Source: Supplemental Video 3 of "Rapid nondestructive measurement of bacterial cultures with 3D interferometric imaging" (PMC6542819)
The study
The authors use WLI, an optical method that maps surface height, to image Gram-negative (Pseudomonas fluorescens) and Gram-positive (Bacillus thuringiensis) bacteria on agar plates over time, and test what it can measure about colonies.

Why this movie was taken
It is part of the high-magnification description of single colonies. It follows one colony of unlabelled Bacillus thuringiensis (subsp. kurstaki HD1) on an agar plate poured in the laboratory. There is no stain or fluorescent marker: each image is a 3D surface profile, and false colour gives height (bar at right, 0 to 8.5 µm: black and yellow lowest, then green, light blue, dark blue, purple, red, pale pink highest). One view, 50x objective with 2x field lens. The printed clock gives hours after plating, from 5.00 to 16.00; each profile takes about 30 to 60 s to acquire. Scale bar 25 µm. Agar in open plates can shrink, so a colony may sink or shift sideways.

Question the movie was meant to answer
How do the outline, height and surface of a single colony change over time, if at all?

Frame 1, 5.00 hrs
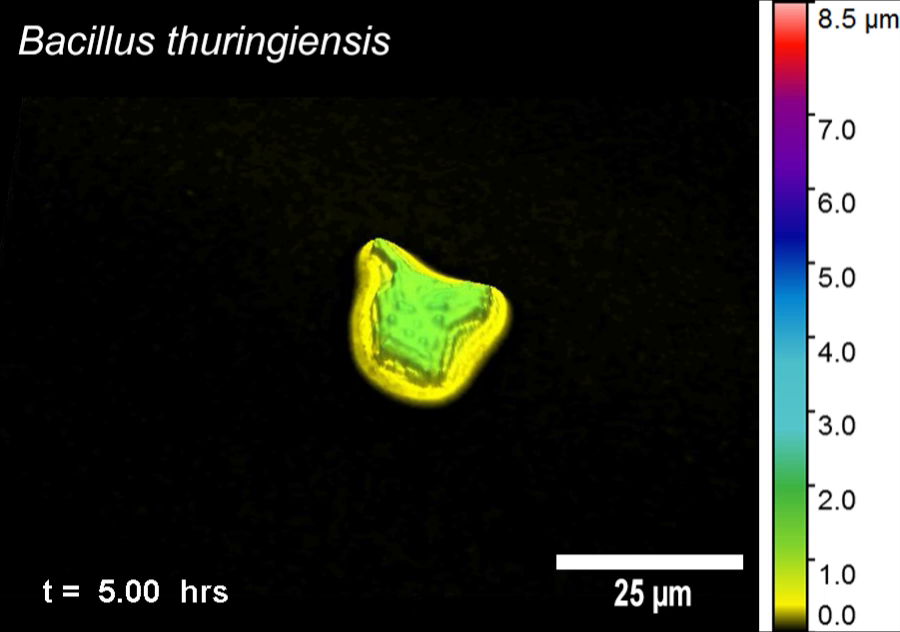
This young *Bacillus thuringiensis* colony is a sheet of rod-shaped, Gram-positive cells between agar, which supplies water and nutrients, and air, which supplies oxygen. The rods are known to be about 1 µm wide and several µm long; they elongate, divide across the middle and often stay joined in chains. Growth inside the sheet pushes its edge outward against friction and adhesion to the agar. In other rod-shaped bacteria, mounting compression eventually tips or buckles cells into a second layer. Height mapping can test how this colony divides its growth between spreading and thickening.

At 5 hours the colony is about 20 µm across, and its plateau stands only about 1 to 1.5 µm above the agar. That is roughly one cell diameter, so the rods probably lie flat in a monolayer, perhaps a few dozen cells after several doublings. The plateau's angular outline, with straight sides and protruding corners, suggests stiff rods or short chains at the border, although single cells are not clearly resolved. The lower, sloping skirt around it, well under one cell high in places, is probably a meniscus of liquid or secreted material drawn up around the cells. The surrounding agar is bare, so this colony has room to expand.

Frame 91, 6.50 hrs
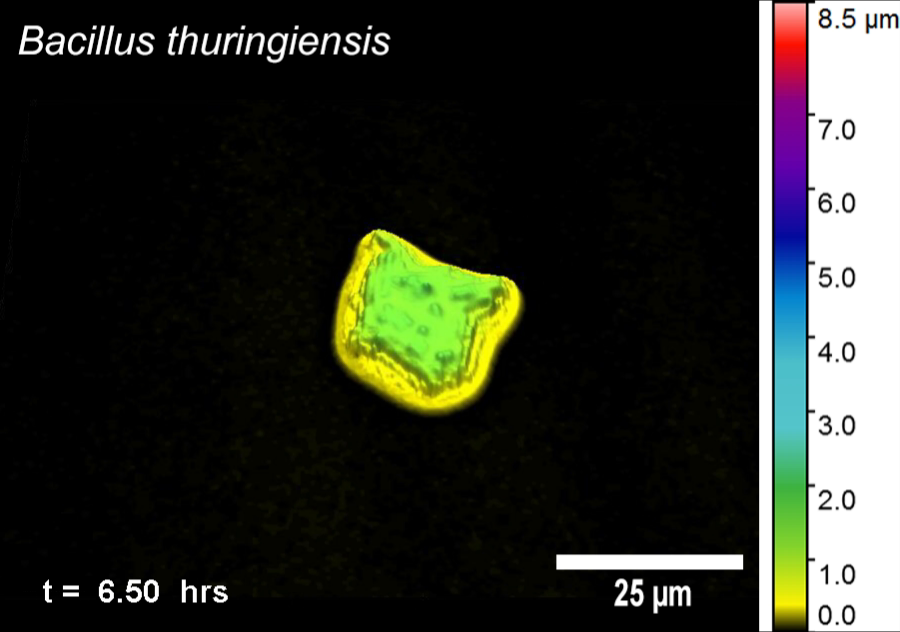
The colony is growing by spreading sideways, with the added cell mass going into the sheet. It barely grows for the first half hour, then its outline widens from about 21 to 25 µm while the plateau stays near 1 to 1.5 µm. Pressure from elongating rods is therefore probably still relieved by sliding outward over the agar more easily than by lifting neighbours into a second layer.

Spreading is uneven. The plateau gains most ground along its left flank and by filling the dent below its right-hand corner, while the lower tip hardly moves and the concave upper edge and two upper corners persist. Stiff, aligned rods or chains probably hold that shape, although uneven adhesion could too. The skirt travels outward with the cells on the left and narrows on the right, where cells push into it, as expected of a meniscus.

The plateau's area grows about 1.5-fold in 1.5 hours, nearly all of it after 5.5 hours, so the cells complete less than one doubling if thickness is constant. That is slow for *Bacillus* in rich, warm medium; a late recovery from plating, or cool or drying agar, may be limiting. Small surface spots shift, but do not establish a second layer.

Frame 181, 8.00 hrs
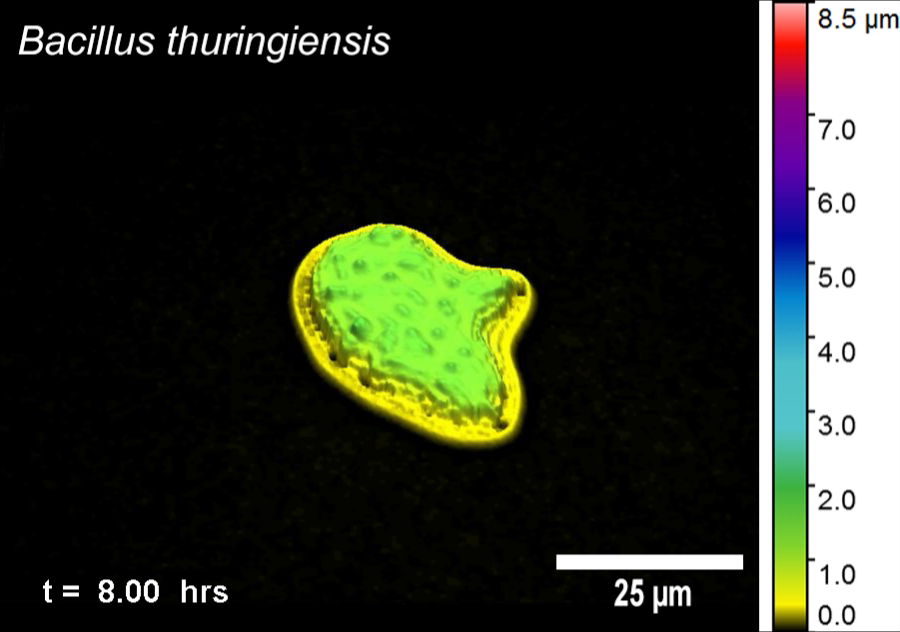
The colony is still spreading as a thin sheet, and faster than before. Its outline widens from about 25 to 33 µm, with the largest gain after 7.5 hours, while the plateau holds at roughly 1 to 1.5 µm. The plateau's area grows about 1.9-fold, so the cells have probably completed close to one doubling.

The upper-left corner is replaced by a broad, rounded front between 7 and 7.5 hours, weakening the idea that fixed stiff chains hold the shape. The cells probably slid and reoriented as those behind elongated. The right flank becomes a notch, partly because the corners on either side advance and partly because, between 7.5 and 7.75 hours, the cell sheet between them draws back by about 1 µm, while the outer edge of the skirt hardly moves. Rods there may have been pulled along with the advancing lobe or turned to face it; local differences in rod alignment or adhesion could decide where this happens.

Oblong relief features about 1 µm wide and 2 to 4 µm long suggest rods lying flat, though they could also be gaps or secreted material. No raised second layer has formed yet.

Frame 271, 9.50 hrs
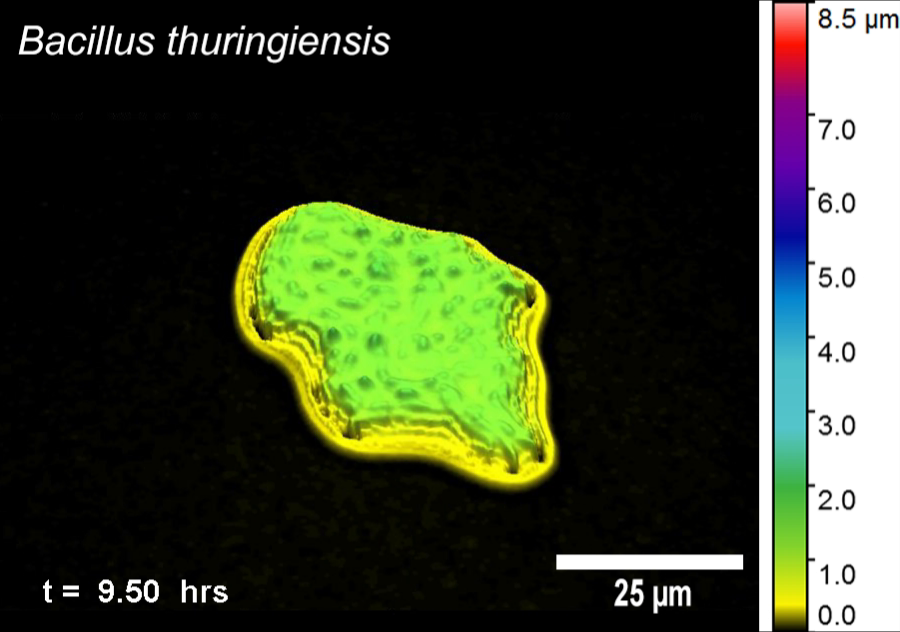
The colony is still adding its new cells sideways. Its outline widens fairly steadily from about 33 to 43 µm and advances on every side, so agar drift alone cannot explain the change. The plateau mostly stays near 1 to 1.5 µm while its area grows about 1.9-fold, suggesting close to one doubling in 1.5 hours if cell packing is constant, the same pace as in the previous interval.

The border keeps remodelling. Between 8.5 and 9 hours the concave upper edge largely fills and the right-hand notch becomes shallower, while the smooth lower-left flank bends inward between advancing lobes. Growth probably pushes groups of aligned rods outward in turn, with local adhesion holding back the edge between them; there is no sign that cells were lost. Parallel ridges running into the lower-right tip suggest rods or chains aligned along it.

Darker, possibly higher patches change from frame to frame, so none yet marks a stable second layer. Overlying cells, gaps or secreted material could produce them.

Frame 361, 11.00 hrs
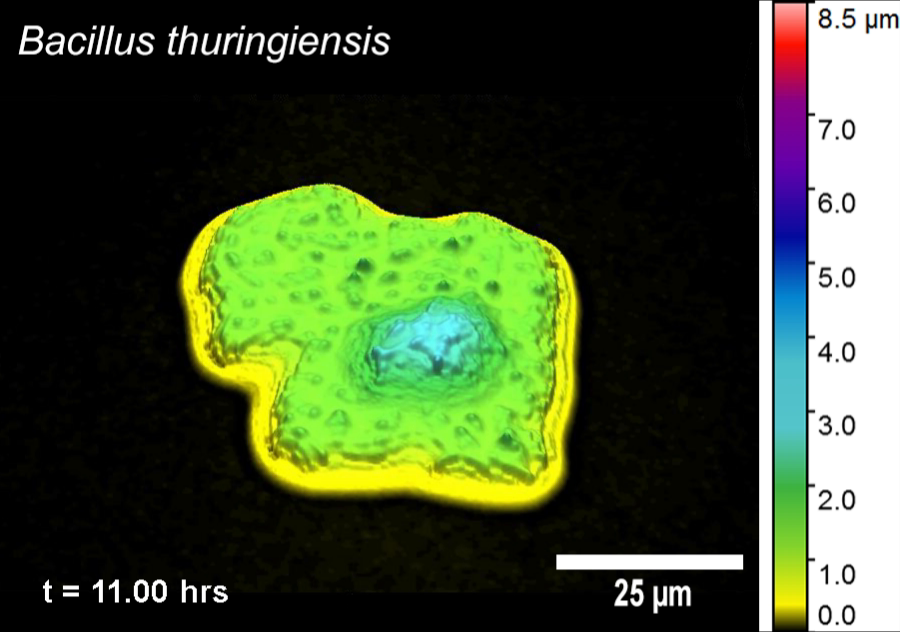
The colony has begun to grow upward as well as outward. Its interior is raising a persistent second layer and perhaps a third. Early raised spots at 10 hours do not clearly last, but by 10.25 hours a patch about 8 µm wide appears within about 5 µm of the colony's centre. It then grows into a mound about 20 µm across at its base and roughly 3 µm high, two to three rod diameters, by 11 hours.

Compression is probably greatest where rods are hemmed in by neighbours, so some tip or slip over others; in *E. coli* the second layer also starts near the centre of the microcolony (PMC3498271, PMC4208374). The mound's footprint slightly more than doubles after 10.5 hours, faster than the sheet is doubling, so division of the first raised cells alone probably cannot explain it; nearby rods are likely being squeezed up too. Secreted matrix or liquid could add height.

Most growth still goes sideways: the outline widens from about 43 to 53 µm while the surrounding plateau stays thin. The lower-left notch deepens to almost 5 µm by 10.25 hours because both neighbouring lobes advance past it, not because its edge retreats, and then starts to fill. The right flank straightens.

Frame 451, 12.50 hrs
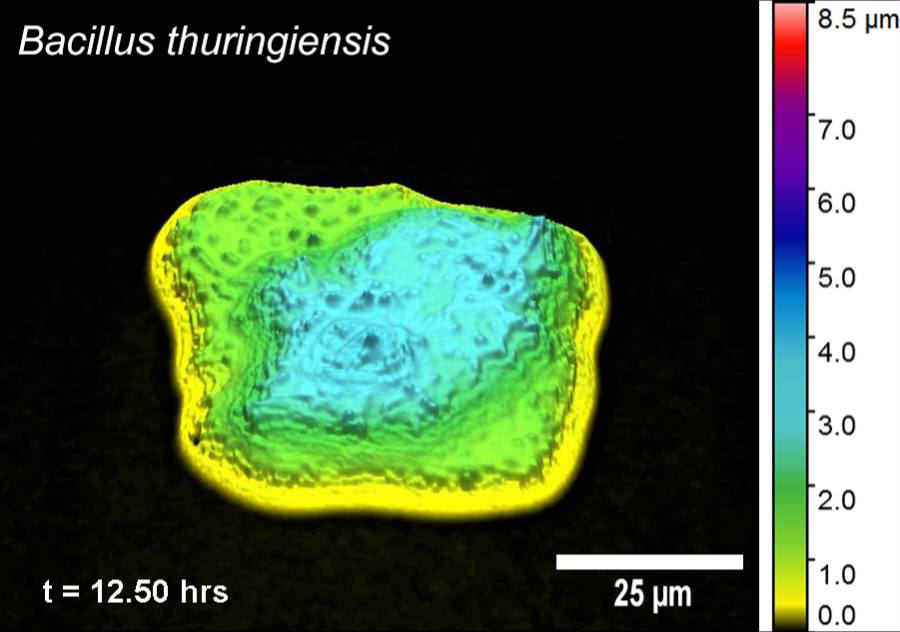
The colony now puts much of its new mass into the upper layers rather than the border. The raised mound's base expands about fivefold, and its flat top more than tenfold, to about 40 µm long, yet it stays near 3 to 3.5 µm high. Rods on top therefore probably slide over those beneath while more are squeezed up from below. Division of the first raised cells alone would be far too slow.

The outline widens only from about 53 to 62 µm and the footprint grows about 1.3-fold, slower than before. Rough total volume nevertheless nearly doubles, as it did in the previous interval, which argues against nutrient shortage and for growth redirected upward, although matrix or liquid could contribute.

By 12.25 hours the upper layers almost reach the upper-right border, while the upper-left flank stays thin; compression is therefore not simply highest at the centre. The lower-left notch largely fills by 12 hours as cells advance into it, but a new shallow bay forms on the left flank by 12.5 hours. Concentric ridges that persist and widen from 12 hours suggest curved chains, buckling or the start of another layer.

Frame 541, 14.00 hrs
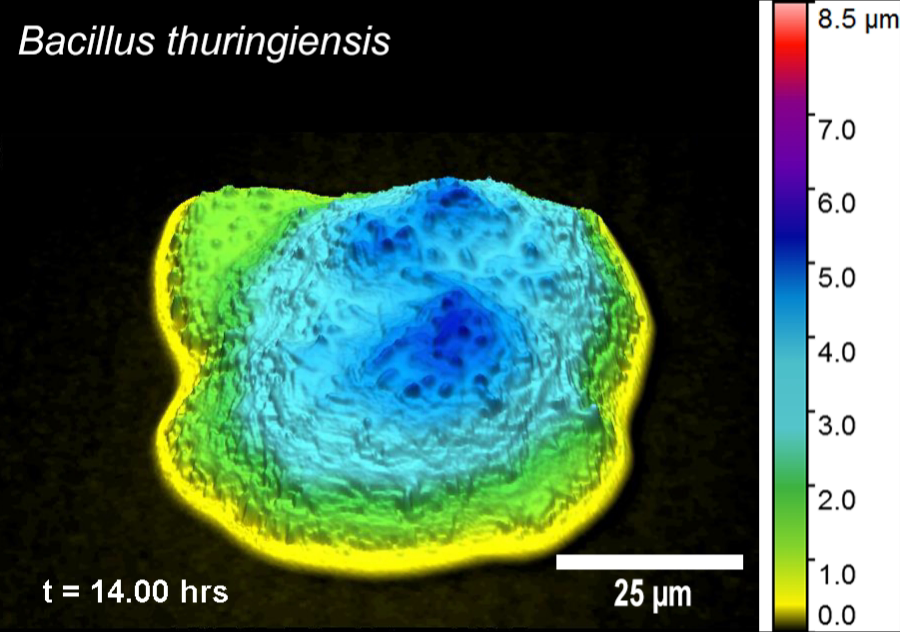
The colony is building a third tier while its second tier spreads over the thin sheet. The terrace at 3 µm and above grows more than two and a half times in area, reaching most of the border by 14 hours and leaving the upper-left lobe as the main remnant near 1 to 1.5 µm. Above it, small raised patches about 4 µm high at 13 hours become a summit about 20 µm long and 5 µm high, slightly right of centre, which broadens mostly after 13.75 hours. Two more peaks rise near the upper border, so several sites are probably compressed enough to push rods up.

The outline widens only from about 62 to 68 µm, yet rough volume rises by somewhat under twofold, so growth remains brisk and increasingly vertical. Spreading is lopsided: the right and lower borders advance 5 to 8 µm while the border of the thin upper-left lobe stands still, although a small shift of the agar could add to the contrast. Fine ridges curving around the summit suggest rods or chains aligned parallel to the border. Rounded bumps on the summits could be tipped-up rod ends, though surface material is possible.

The bay on the left flank deepens to about 3 µm as the lower-left lobe advances.

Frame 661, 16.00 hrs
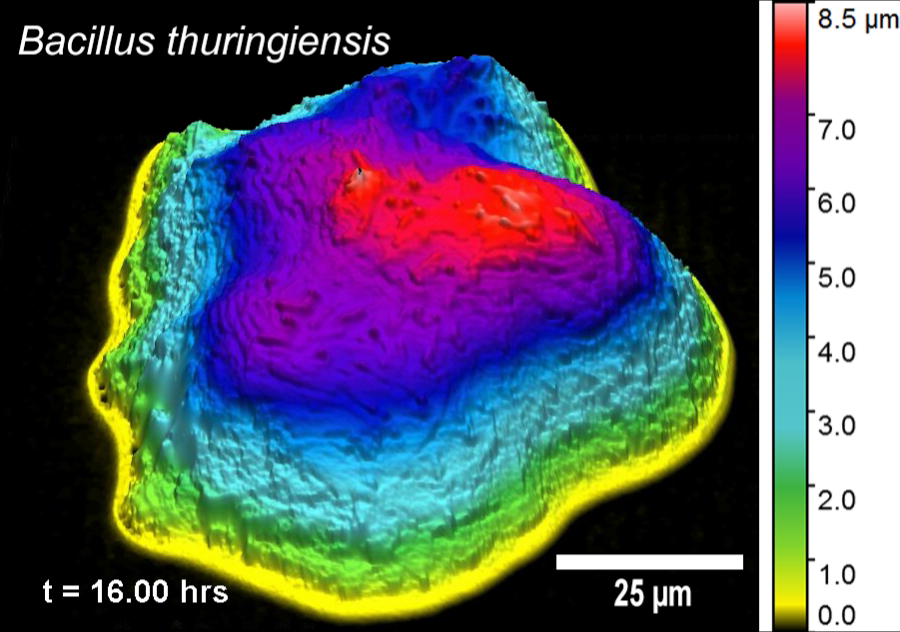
The colony is thickening and spreading quickly at once. Its summit rises from about 5 to 8 µm, while its outline widens from about 68 to 87 µm, at roughly 7 µm per hour before 15 hours and 13 µm per hour after. Rough volume more than doubles in two hours, so nutrients and oxygen evidently still support brisk growth.

By 15 hours the separate peaks largely merge into one raised tier. That tier reaches 6 to 7 µm and about 60 µm long by 16 hours, carrying an off-centre cap roughly 35 µm long. Rounded bumps come first and smoother, ridged surfaces follow, so rods probably push up at several sites, then lie flat as neighbours join them.

The thin upper-left lobe is mostly covered by 16 hours. The left bay fills by 15 hours, but an outward point forms there later. The lower-right border bends inward after 15.25 hours and ends up to 3 µm behind its earlier line, by retreat of the edge or a sideways shift of the agar; either way outward pushing remains uneven. The thin rim near one cell high keeps about the same area while the footprint grows twice as fast, so growth in that rim alone probably cannot drive the speed-up. Piled-up cells may press the sheet outward; liquid drawn from the agar could also contribute.

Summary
A *Bacillus thuringiensis* colony grows as rods elongate and divide between nutrient-supplying agar and oxygen-supplying air. New cell mass pushes neighbours outward until, probably, friction and adhesion make slipping upward easier. From 5 to 9.5 hours this colony spread as a sheet about 1 to 1.5 µm high, probably one cell thick, widening from about 21 to 43 µm after a first half hour with almost no growth. After early spots at 10 hours, a lasting raised patch appeared near the centre by 10.25 hours and became a mound about 3 µm high by 11 hours. Upper layers then expanded across the sheet faster than its border advanced. A third tier formed from several sites between 13 and 14 hours and merged by 15 hours. By 16 hours the colony was about 87 µm wide and 8 µm high, spreading and thickening together. From 6.5 hours, rough volume doubles about every 1.5 to 2 hours with no late slowdown, so nutrients and oxygen probably remained sufficient and what changed was mainly where new cells went.

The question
All three properties change, and the movie answers this clearly for one colony. The outline grows about fourfold in width and keeps remodelling, from angular (5 hours) to rounded and notched (8, 11 hours), nearly four-sided (12.5 hours) and lobed (16 hours). Height stays near one cell diameter until about 10 hours, then rises in tiers (11, 12.5, 14, 16 hours). The surface goes from a spotted plateau to ridged, stepped terraces. The answer on mechanism is only partial: cells are not clearly resolved, and cells, matrix and liquid cannot be separated. Oblique viewing hides part of the far side, and agar shrinkage could bias absolute heights or shift the border.

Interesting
1. The sheet stays thin until about 45 to 50 µm wide, then layers up. A critical compression may trigger this; the timing is clear, the cause moderately likely. The size is probably not fixed for the species: in a lower-magnification movie from the same study, most *B. thuringiensis* colonies 60 to 100 µm across at 8 hours showed no patch above about 3 µm, although small ones could be missed. In *E. coli* pressed under agarose, the size at which the second layer forms depends on agarose concentration (PMC4208374). Tracking fluorescent membranes by confocal microscopy on agar of different stiffness would show whether friction and adhesion set it here.

2. The first raised patch is near the centre, but later upper layers rise at several sites, reach the upper-right border by 12.25 hours and leave the upper-left lobe thin until late. Local rod alignment or adhesion may therefore set where cells escape upward, rather than distance from the edge alone; in chaining *B. subtilis*, multilayers appear where chains buckle locally (PMC6533293). I am moderately sure of the pattern, unsure of the cause. Mapping rod orientation before each mound appears, in many colonies, would test it.

3. Border notches fill and re-form, and widening speeds up after 15 hours although the thin rim does not grow. In *E. coli* colonies the one-cell rim sets the spreading speed (PMC12106844), so something else may help here: piled cells pressing outward, or liquid drawn from agar. Buckling chains could shape notches. I am unsure. Comparing chain-separating or matrix-deficient mutants, and agar of different moisture, would distinguish these.

